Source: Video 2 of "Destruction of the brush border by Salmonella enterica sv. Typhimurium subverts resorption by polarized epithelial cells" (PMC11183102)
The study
The authors infect polarized epithelial cell layers from the apical side with Salmonella enterica serovar Typhimurium, wild type or lacking particular type III secretion effector proteins, and examine the brush border (apical microvilli), F-actin and apical uptake.

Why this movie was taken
To follow ezrin, a protein that links F-actin to the plasma membrane of microvilli, in living cells. MDCK cells express GFP-ezrin (green in the merge) and β-actin-RFP (red in the merge). Top row: non-infected cells. Bottom row: cells infected with wild-type strain SL1344; the bacteria are not visible. Columns: β-actin (grey), ezrin (grey; the label looks like "Eznn"), merge. Each grey panel has orthogonal side views to its right and below; thin crossing lines mark the section positions. The small colour bar in the merge panels is not explained. Live-cell imaging, about 35 min; clocks in the merge panels (h:min:sec:ms) start at zero and differ slightly between rows at the end. The delay between adding bacteria and the first frame is not stated. Scale bar 5 µm.

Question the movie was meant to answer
How are ezrin and β-actin distributed over time, from above and from the side, in infected and non-infected cells?

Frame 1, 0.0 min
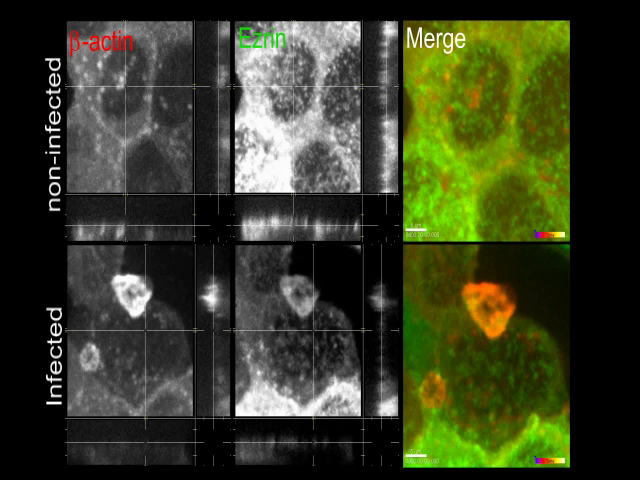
These are polarized MDCK cells, whose apical surface carries microvilli: actin bundles sheathed in membrane. Ezrin, when active, ties that membrane to the F-actin, so GFP-ezrin marks the brush border while β-actin-RFP reports actin more generally. From other work, Salmonella injects type III effectors that activate host Rho-family GTPases and drive actin polymerization, raising membrane ruffles that engulf the bacterium. The movie asks whether ezrin stays in microvilli or joins this new actin.

The non-infected cells look like a resting epithelium. Ezrin forms dense puncta, most easily resolved over the dark, probably nuclear, regions, and short upright streaks at the apical edge in side view, as expected for microvilli. Actin is more diffuse, with spots and faint cell borders. Ezrin brightness differs between neighbours, probably through uneven expression.

The infected layer is already responding at clock zero. Two compact actin-rich structures, one about 13 by 10 µm and a rounder one 6–7 µm across, are probably invasion ruffles. The larger bulges above the apical plane and contains ezrin too, though actin dominates. Dark pockets inside it could be enclosed fluid or bacteria, which are unlabelled. The dim central cell keeps ezrin puncta across its apex, and in side view sparse upright ezrin streaks, so any remodelling seems local so far. The starting brightness of individual cells makes comparison between rows unsafe.

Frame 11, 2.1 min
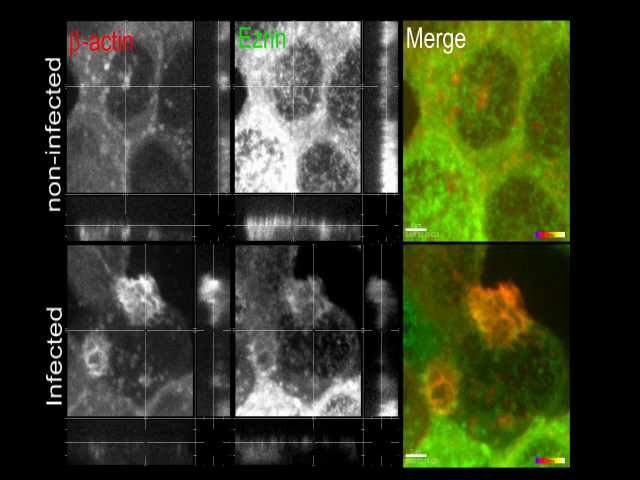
The invasion ruffles are spreading within two minutes, fast enough to point to ongoing actin assembly and membrane protrusion. The larger ruffle opens stepwise from a compact wedge into a lacy, spiked mass about 17 by 12 µm, and in side view it extends further along the apical surface. Its β-actin is now less concentrated, as if the network is spreading into thin folds rather than simply accumulating; bleaching could contribute.

Ezrin goes with it, filling the expanding folds. The smaller structure grows to a round 9–10 µm around a dark centre, and a faint ezrin ring now accompanies its actin. Ezrin is therefore not confined to microvilli, though this cannot separate active actin-membrane linking from ezrin carried in with cytoplasm or membrane.

Ezrin puncta on the dim central cell look sparser and more mesh-like, perhaps early microvillus loss, but a focus shift could do the same. The non-infected cells keep their apical ezrin streaks and show no ruffles.

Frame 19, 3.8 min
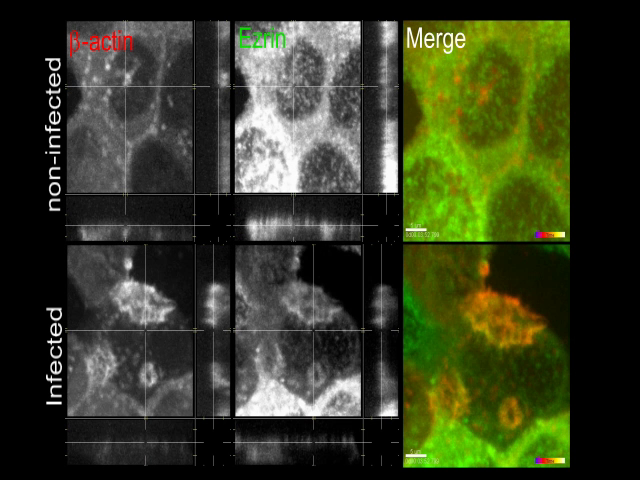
The infected cell is starting a new ruffle while the older ones mature, so the layer holds actin responses of different ages. On the dim central cell, a faint actin patch becomes a distinct ring within about a minute and widens to roughly 6 µm, with a matching rise in side view. This is probably local effector-driven actin assembly around a newly docked bacterium, though the bacteria are invisible. Ezrin is faint there until the ring is well formed, so actin may lead, but weak signal could hide early ezrin.

The older ring fills in its dark centre and becomes a looser, slightly dimmer actin mesh about 11 µm wide, as its folds spread rather than contract. The largest ruffle stretches along the cell edge to about 21 µm, still carrying ezrin. An actin-rich knob about 2.5 µm across appears beside it in the last frame, either a new ruffle or a protrusion.

The central cell still shows fine upright ezrin streaks in side view, and one non-infected cell's ezrin also turns mesh-like, so my earlier hint of microvillus loss is not yet confirmed.

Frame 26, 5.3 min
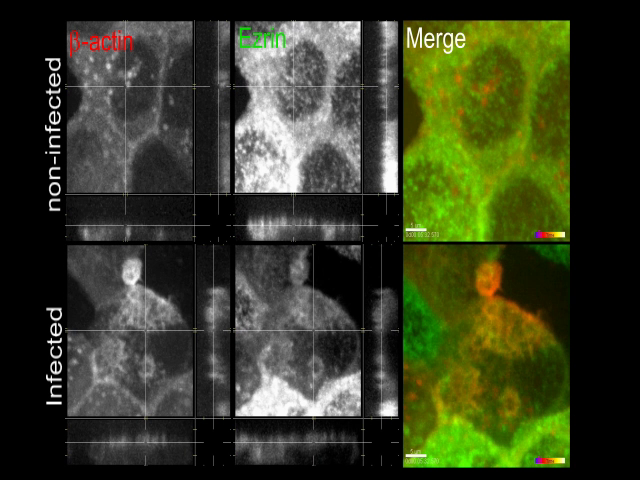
The ruffles are now at opposite stages: the newest is building actin while the older ones loosen. The actin-rich knob is the active site, growing over about 100 seconds from roughly 2.5 to 6.5 µm across, with a bright actin rim and a darker middle. Ezrin follows, but actin clearly dominates. This supports a new ruffle, probably cupping around unseen bacteria or fluid, though an actin-coated bleb remains possible.

The largest ruffle loses its sharp folds and settles into a dimmer, finer mesh along the cell edge, with ezrin still spread through it. This is probably actin turnover as the folds relax onto the surface. The central ring's actin fades too, while its ezrin ring stays visible, so ezrin may outlast the actin burst.

The central cell also gains short actin streaks at its apex in side view. They appear as the spreading actin mesh reaches the section, so they are more likely folds cut across than microvilli, whose ezrin streaks carried little β-actin before. The whole layer, neighbours included, starts to rise in the stack as an ezrin-rich neighbour sharpens into view, which suggests a focus change; side views are now the safer guide. Non-infected cells keep their apical ezrin streaks.

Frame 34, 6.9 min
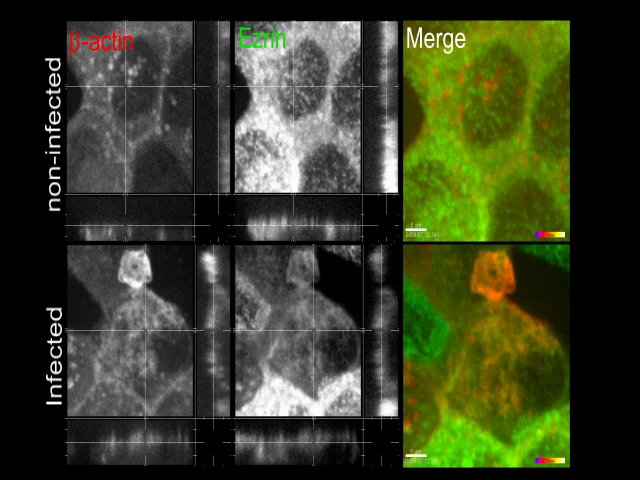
The new ruffle keeps advancing while the older ones merge into a shared actin mesh. The actin-rich knob grows steadily to roughly 11 by 9 µm, becoming angular with a bright actin rim and a small, sharply bounded dark pocket. In side view it stands above the neighbouring apical surface. An angular, folded edge fits an assembling ruffle better than a rounded bleb, and the pocket could be trapped fluid or an unlabelled bacterium. Ezrin fills the knob more evenly and faintly than actin, so it probably joins the protrusion without driving its growth.

On the central cell, the older ring and the large ruffle lose their boundaries and join into a loose actin network across most of the apex. This resembles the reticular actin that covers the apical side of MDCK cells after Salmonella entry, where microvilli are gone (PMC10018140). The small ring's ezrin dissolves while a clumpy actin patch remains, so my suggestion that ezrin outlasts actin no longer holds.

The cell's ezrin is shifting too: puncta give way to a brighter, more even signal from above, and in side view a thicker band forms with actin beneath the remaining streaks. Microvillus loss may be starting here, though the imaging plane also cuts deeper as the layer rises. Non-infected cells are essentially unchanged.

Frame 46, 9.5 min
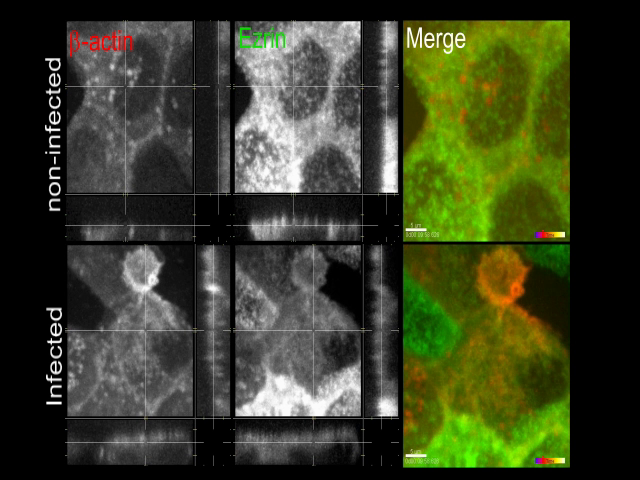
The youngest ruffle moves from growth to remodelling, concentrating actin at one small site. The knob enlarges only slowly (to about 13 by 10 µm), rounding up into a scalloped outline, losing its central pocket and dimming inside. Meanwhile a small actin ring, roughly 2 µm across, appears at its edge soon after 7.5 min and becomes sharp by about 9 min, with an intense actin focus at the knob's base in side view. This could be a closing macropinosome or an actin coat around an entering bacterium; without labelled bacteria or fluid, neither uptake nor closure is shown. Ezrin faintly lines the ring too, but actin still dominates.

The central cell's merged actin mesh disperses into a finer, more even layer, probably through continued filament turnover. Its ezrin follows, losing most of its puncta from above and merging into a continuous apical band in side view, with streaks left mainly toward the far side of the cell. The ezrin-rich neighbour in the same section keeps its streaks. That contrast fits local microvillus effacement rather than focus alone, since both cells rise together in the stack. Non-infected cells keep their apical ezrin streaks, though some puncta look coarser and sparser, so punctum spacing alone cannot indicate infection damage.

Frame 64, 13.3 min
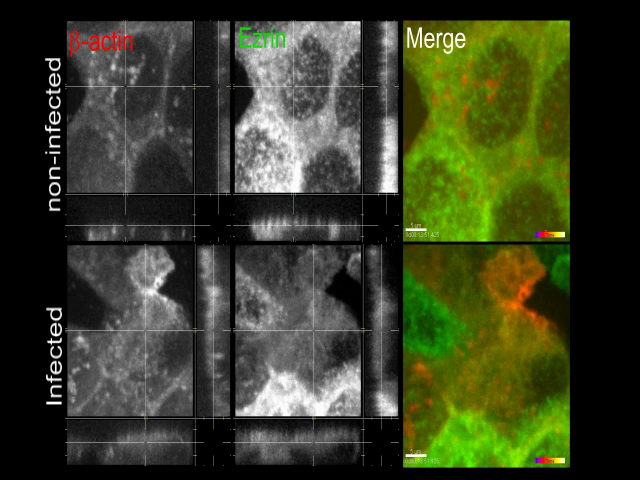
The youngest ruffle is now entering the loosening phase the older ones went through, while one site on its edge keeps its actin. The knob's bright, continuous actin rim breaks up gradually and the whole structure spreads to about 16 µm wide, becoming a dimmer, lobed mesh. This probably means disassembly is overtaking new polymerization as the folds relax. Ezrin fades with it, until the knob barely stands out from the neighbouring cell surface, so ezrin is not left behind as a stable coat.

The small actin ring stays at the knob's edge for most of the interval, distorts slightly and becomes less distinct by the end. Having lasted about five minutes without visibly moving inward, it fits a slow-closing cup or an actin coat around a docked bacterium; uptake is still not shown. The actin focus at the base also weakens in side view, although movement out of that section could contribute.

The central cell has largely lost its upright ezrin streaks: in side view ezrin forms a thick, nearly continuous apical band above an even actin layer, while the ezrin-rich neighbour beside it stays streaked. Ezrin has probably left the microvilli as these collapsed, spreading through the apical cytoplasm or membrane. Non-infected cells keep their ezrin streaks.

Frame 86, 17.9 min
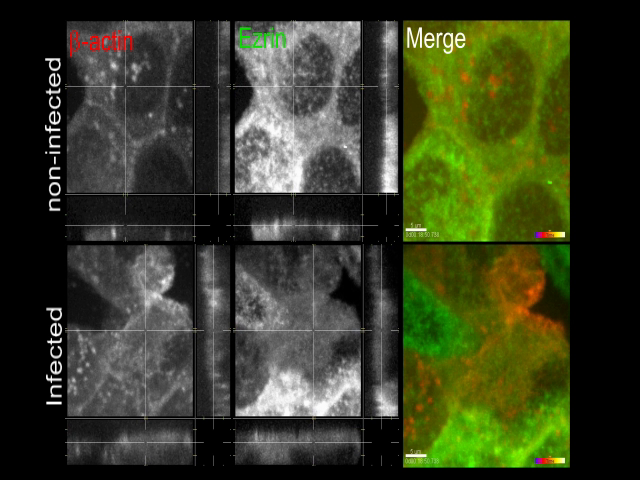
The youngest ruffle has stopped expanding and is now a rounded, relaxing protrusion, its remaining actin gathered on one side. Over these five minutes the knob narrows slightly, from about 16 to 14–15 µm, while its lobed edge smooths. β-actin thins over most of it but persists along the free edge and at the base, continuous with the cell border. Some local assembly or cortical tension probably continues there after the broad burst has ended.

The small actin ring loses its centre early and merges into this edge band. Closure, disassembly and movement out of the plane remain possible, so uptake is still unproven. Ezrin in the knob stays faint and mottled, with no enrichment matching the actin band.

On the central cell, both proteins become more even, and its apex stays a smooth band in side view with little sign of streaks; those still visible lie over the ezrin-rich neighbour. With microvilli normally rebuilt within minutes (half-life about 10 min, PMC10018140), this suggests rebuilding is blocked or delayed. A bright neighbour gradually loses a thin ezrin-rich spike, probably by retraction.

In the non-infected layer, ezrin streaks blur as actin borders sharpen, suggesting focal drift rather than brush-border loss.

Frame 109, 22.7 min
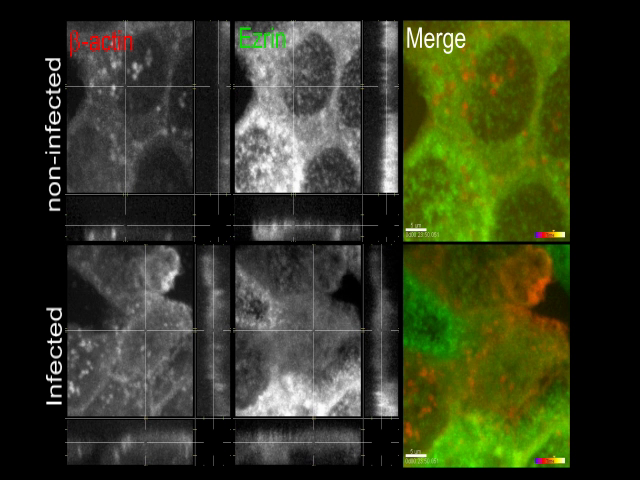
The last ruffle's actin is drawing into one patch while the rest of the structure dissolves into the surrounding surface. The knob's inner boundary becomes indistinct, and at about 22 min on the clock the actin at its base, where it met the central cell's border, fades. β-actin stays strong only along the free edge, which shifts outward by 1–2 µm and turns notched. That edge is probably still cycling between small protrusion and retraction, though cortical contraction could produce the same notches. My earlier pairing of edge and base as one persistent band therefore no longer holds. Ezrin stays faint there, without matching enrichment.

A rounded pocket about 2 µm across also settles near the knob's tip from about 21 min on the clock, excluding ezrin and, by the end, β-actin as well. It could be a macropinosome, a bacterial vacuole or a gap between folds.

The central cell shows no brush-border recovery: its border actin weakens and small actin spots remain, but ezrin stays a smooth apical band, with streaks confined to the ezrin-rich neighbour. No new ruffle appears.

In non-infected cells, ezrin puncta sharpen again as actin borders fade, which supports focal drift behind the earlier blurring.

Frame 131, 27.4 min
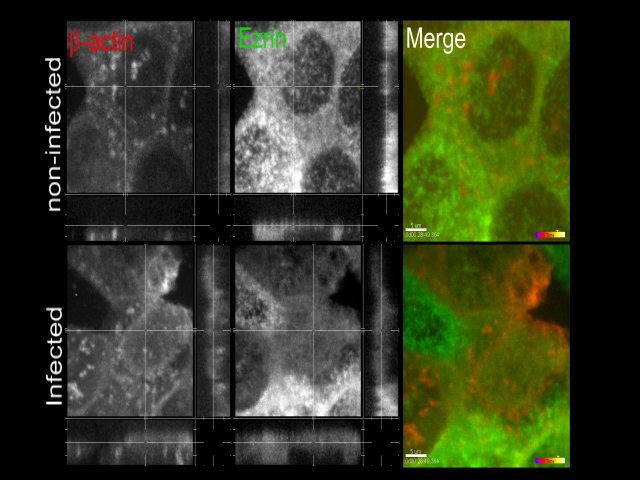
The last ruffle is turning into a perforated remnant as its actin patch persists. An actin arc briefly redraws the knob's inner boundary early in the interval, then fades again, so its loss in my last note was not a simple one-way dissolution. The rounded pocket near the knob's tip, roughly 2 µm across, deepens, and fainter ones show nearer the base; by the end several have thin actin rims. Ezrin is excluded from matching spots, which argues for real cytoplasm-free spaces rather than local actin loss. They could be macropinosomes, bacteria-containing vacuoles or gaps between folds; neither sealing nor uptake is shown. A lifetime of several minutes makes a brief gap between moving folds less likely for the tip pocket. β-actin stays concentrated along the free edge, without matching ezrin enrichment, so some assembly or contraction probably continues there.

The central cell raises no new ruffle. Its apical actin is smoother, bounded by a faint curved line that may partly reflect focus, and its ezrin remains an even band in side view, without the streaks that its ezrin-rich neighbour still shows. Non-infected cells keep their ezrin puncta and streaks.

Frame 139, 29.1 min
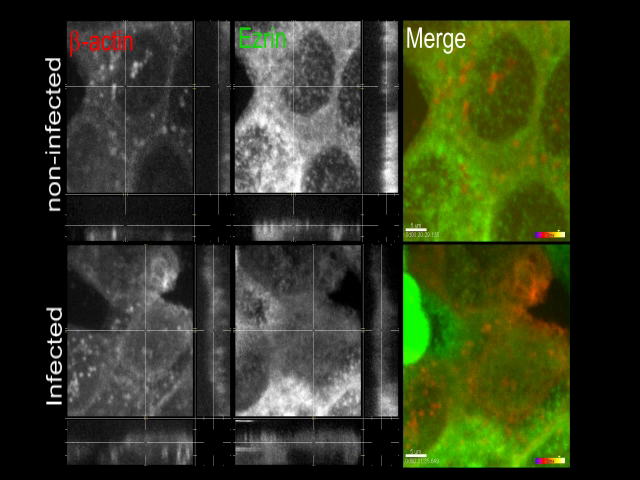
The last ruffle is reorganizing its actin rather than simply dissolving. Its free-edge patch loses prominence as a curved rim redraws around a rounded knob, enclosing a clear actin ring about 5 µm across with an intense focus near the base. Arcs around the lower pocket precede the ring, so it probably reflects renewed local assembly or cortical contraction around that pocket. Ezrin shows no matching ring; the lower pocket becomes less distinct in ezrin while the one near the tip persists, so neither sealing nor uptake is demonstrated. The infected clock jumps about 1.7 min before the last frame, so this change may be less abrupt than it looks.

A smooth, saturated ezrin-GFP body, with no matching actin signal, now enters beside the ezrin-rich neighbour. Thin bright lines at separate heights in side view suggest it moved during the z-scan: probably a loose, rounded cell or fragment drifting in, not a ruffle.

The central cell keeps actin spots, but its ezrin is still an even apical band; the streaks in the side view sit over the ezrin-rich neighbour. Non-infected cells show no ruffles.

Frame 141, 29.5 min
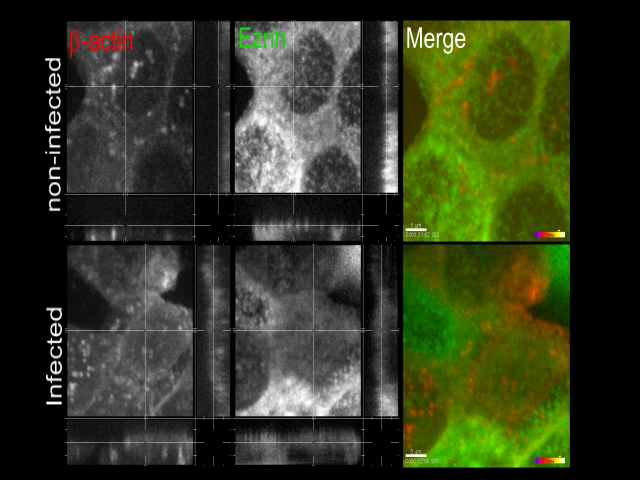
The smooth ezrin-GFP body leaves within one 33-second interval, and the ezrin-rich neighbour beneath it stays intact. That supports a loose, floating cell or fragment, not part of the layer. Its bright lines beside that neighbour vanish from the side view, leaving the neighbour's own regular upright ezrin streaks, consistent with intact microvilli there, and a thin line now runs along the bottom of the section. A diffuse ezrin glow without matching actin brightens beyond the ruffle. Both are probably light from this or another floating body caught during the scan, not ezrin recruitment.

The last ruffle's actin ring quickly loses definition, leaving a blurred, rounded cap with its actin focus still at the base. Either the ring's actin is turning over or the knob has shifted in height; neither shows closure or uptake. The renewed assembly I suggested last time was therefore short-lived at best, though the basal focus is more persistent.

The central cell keeps its scattered actin spots and smooth ezrin band, and raises no new ruffle. Non-infected cells are essentially unchanged.

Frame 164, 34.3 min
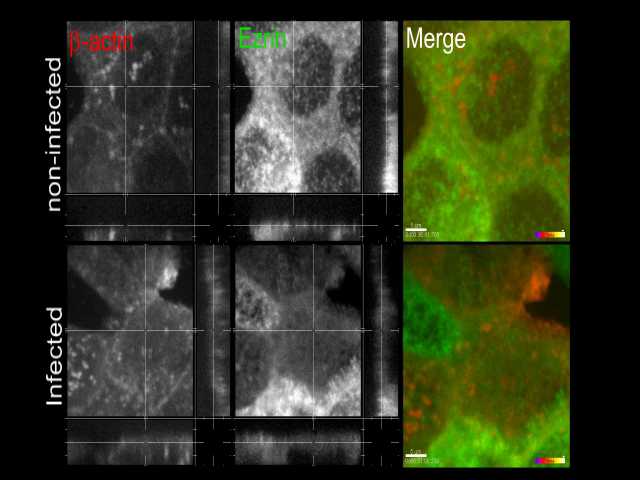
The last ruffle is contracting into a compact actin remnant, not dispersing completely. Over about five minutes on the clock, its rounded inner part blends into the cell surface while β-actin stays bright along the free edge and base. The knob's actin-rich area narrows from about 12 to 6 µm. Broad folds are probably being disassembled or retracted while local assembly or cortical tension holds the edge. Ezrin remains faint there, with no enrichment to match the actin, and bacterial uptake is still not shown.

The diffuse ezrin glow beyond the ruffle clears by the next frame, and half a minute later a saturated patch flashes for a single frame over the ezrin-rich cell on the opposite side. Such hops fit a drifting, floating body, not the layer. The central cell raises no new ruffle, and its actin stays smooth with scattered spots over an even ezrin band. The ezrin-rich neighbour keeps a fine, serrated fringe over its edge, consistent with microvilli seen obliquely, so a brush border and a smooth apex lie side by side. Apical streaks blur over this neighbour and in the non-infected row at the end, so a focus change is likelier than new microvillus loss there.

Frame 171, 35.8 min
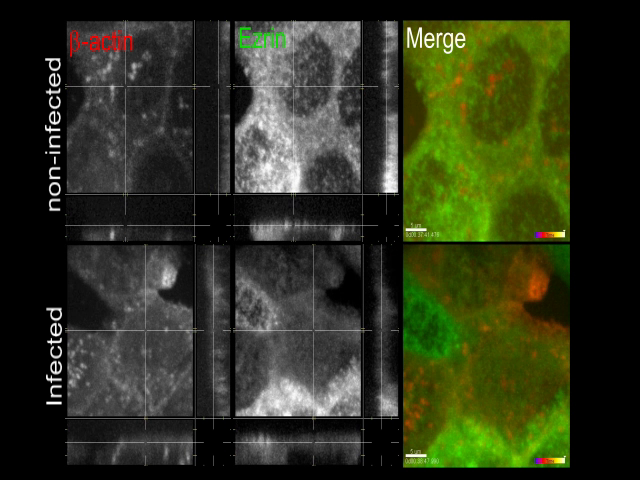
The last ruffle persists as a small actin-rich remnant rather than fully dissolving, and the rest of the infected layer stays quiet. Over about 100 seconds, β-actin remains concentrated in a patch about 5 µm across at the free edge, whose notched outline rounds up. A faint inner border also reappears by the end, so the narrowing I described earlier probably reflected loss of actin contrast more than full retraction of the knob. Residual actin assembly or cortical tension could round this edge. Ezrin outlines the knob only weakly and is not enriched with the actin patch; uptake remains unshown.

Upright ezrin streaks sharpen again in side view over the ezrin-rich neighbour and in the non-infected row, which supports a focus change behind the last blur. The central cell does not share this recovery: its ezrin stays an even band with no streaks, so its microvilli have probably not re-formed by the end of the recording. The actin streaks in its side view lie below the apex and along a slanting cell border, so they are not microvilli. Ezrin puncta shift slightly in the non-infected cells, probably through ordinary microvillus movement, and no ruffles form.

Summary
MDCK microvilli are actin bundles joined to the membrane by ezrin. Salmonella is known to inject effectors that drive actin into invasion ruffles. The infected layer already carried two actin-rich, ezrin-containing ruffles at clock zero. They spread within about 2 min, and a third ring formed on the central cell by 4 min. By 5.5 min on the clock, these were loosening into an actin mesh while a fourth ruffle, an actin-rich knob, grew beside them. The knob widened to about 16 µm by 14 min and lost most of its dense actin by 18.8 min; a 5 µm actin patch remained at its free edge at 38.8 min. Such asynchrony probably reflects separate bacterial contacts, followed by actin turnover.

Meanwhile the central cell exchanged its ezrin puncta and streaks for a smooth apical band, mostly between about 5 and 14 min, as the mesh spread over its apex. It did not visibly regain them. The ezrin-rich neighbour kept its streaks, and non-infected cells kept punctate ezrin and raised no ruffles.

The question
The movie answers largely. In non-infected cells, ezrin stays in apical puncta and upright streaks throughout (0 to 37.7 min), blurring at times with focus, while actin forms spots and faint borders. In infected cells, both proteins enter ruffles that rise above the apex (0 and 5.5 min), with actin dominating. As ruffles relax, both spread across the central cell. In side view its ezrin streaks lose most of their contrast by about 14 min and decline further to the end, while those of the ezrin-rich neighbour in the same section and of non-infected cells persist. This matches published loss of microvilli and reticular apical actin in infected MDCK cells (PMC10018140). The infected layer rises in the stack from about 4 to 10 min, so part of the smoothing seen from above is a deeper section; the side view and the neighbour argue that the loss is real. Bacteria are invisible, the pre-infection state is missing, and only one field per condition is shown.

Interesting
First, actin persists at the last ruffle's free edge without matching ezrin enrichment (18.8 to 38.8 min). It could mark continued assembly, contraction or a bacterium that is still signalling. I am confident of the pattern, not the cause. Labelled bacteria, actin photobleaching and Arp2/3 or myosin inhibitors would separate these.

Second, dark pockets and actin rings appear within the knob: a small ring at its edge from about 8 to 15 min, an ezrin-excluding pocket about 2 µm across near its tip from about 21 min to near the end, and a 5 µm ring at 31.6 min. They could be macropinosomes, bacterial vacuoles or gaps between folds; the tip pocket's persistence favours a vacuole, with low confidence. Fluid dextran, fluorescent bacteria and a membrane marker would show whether they seal.

Third, a smooth apex and an intact brush border lie side by side in one layer. The loss seems to follow which cell ruffled, as expected if effectors stay within the cell they enter. I am moderately confident of the contrast, from one cell of each kind; counting ezrin streaks against labelled bacteria in many cells, with effector mutants, would test it.

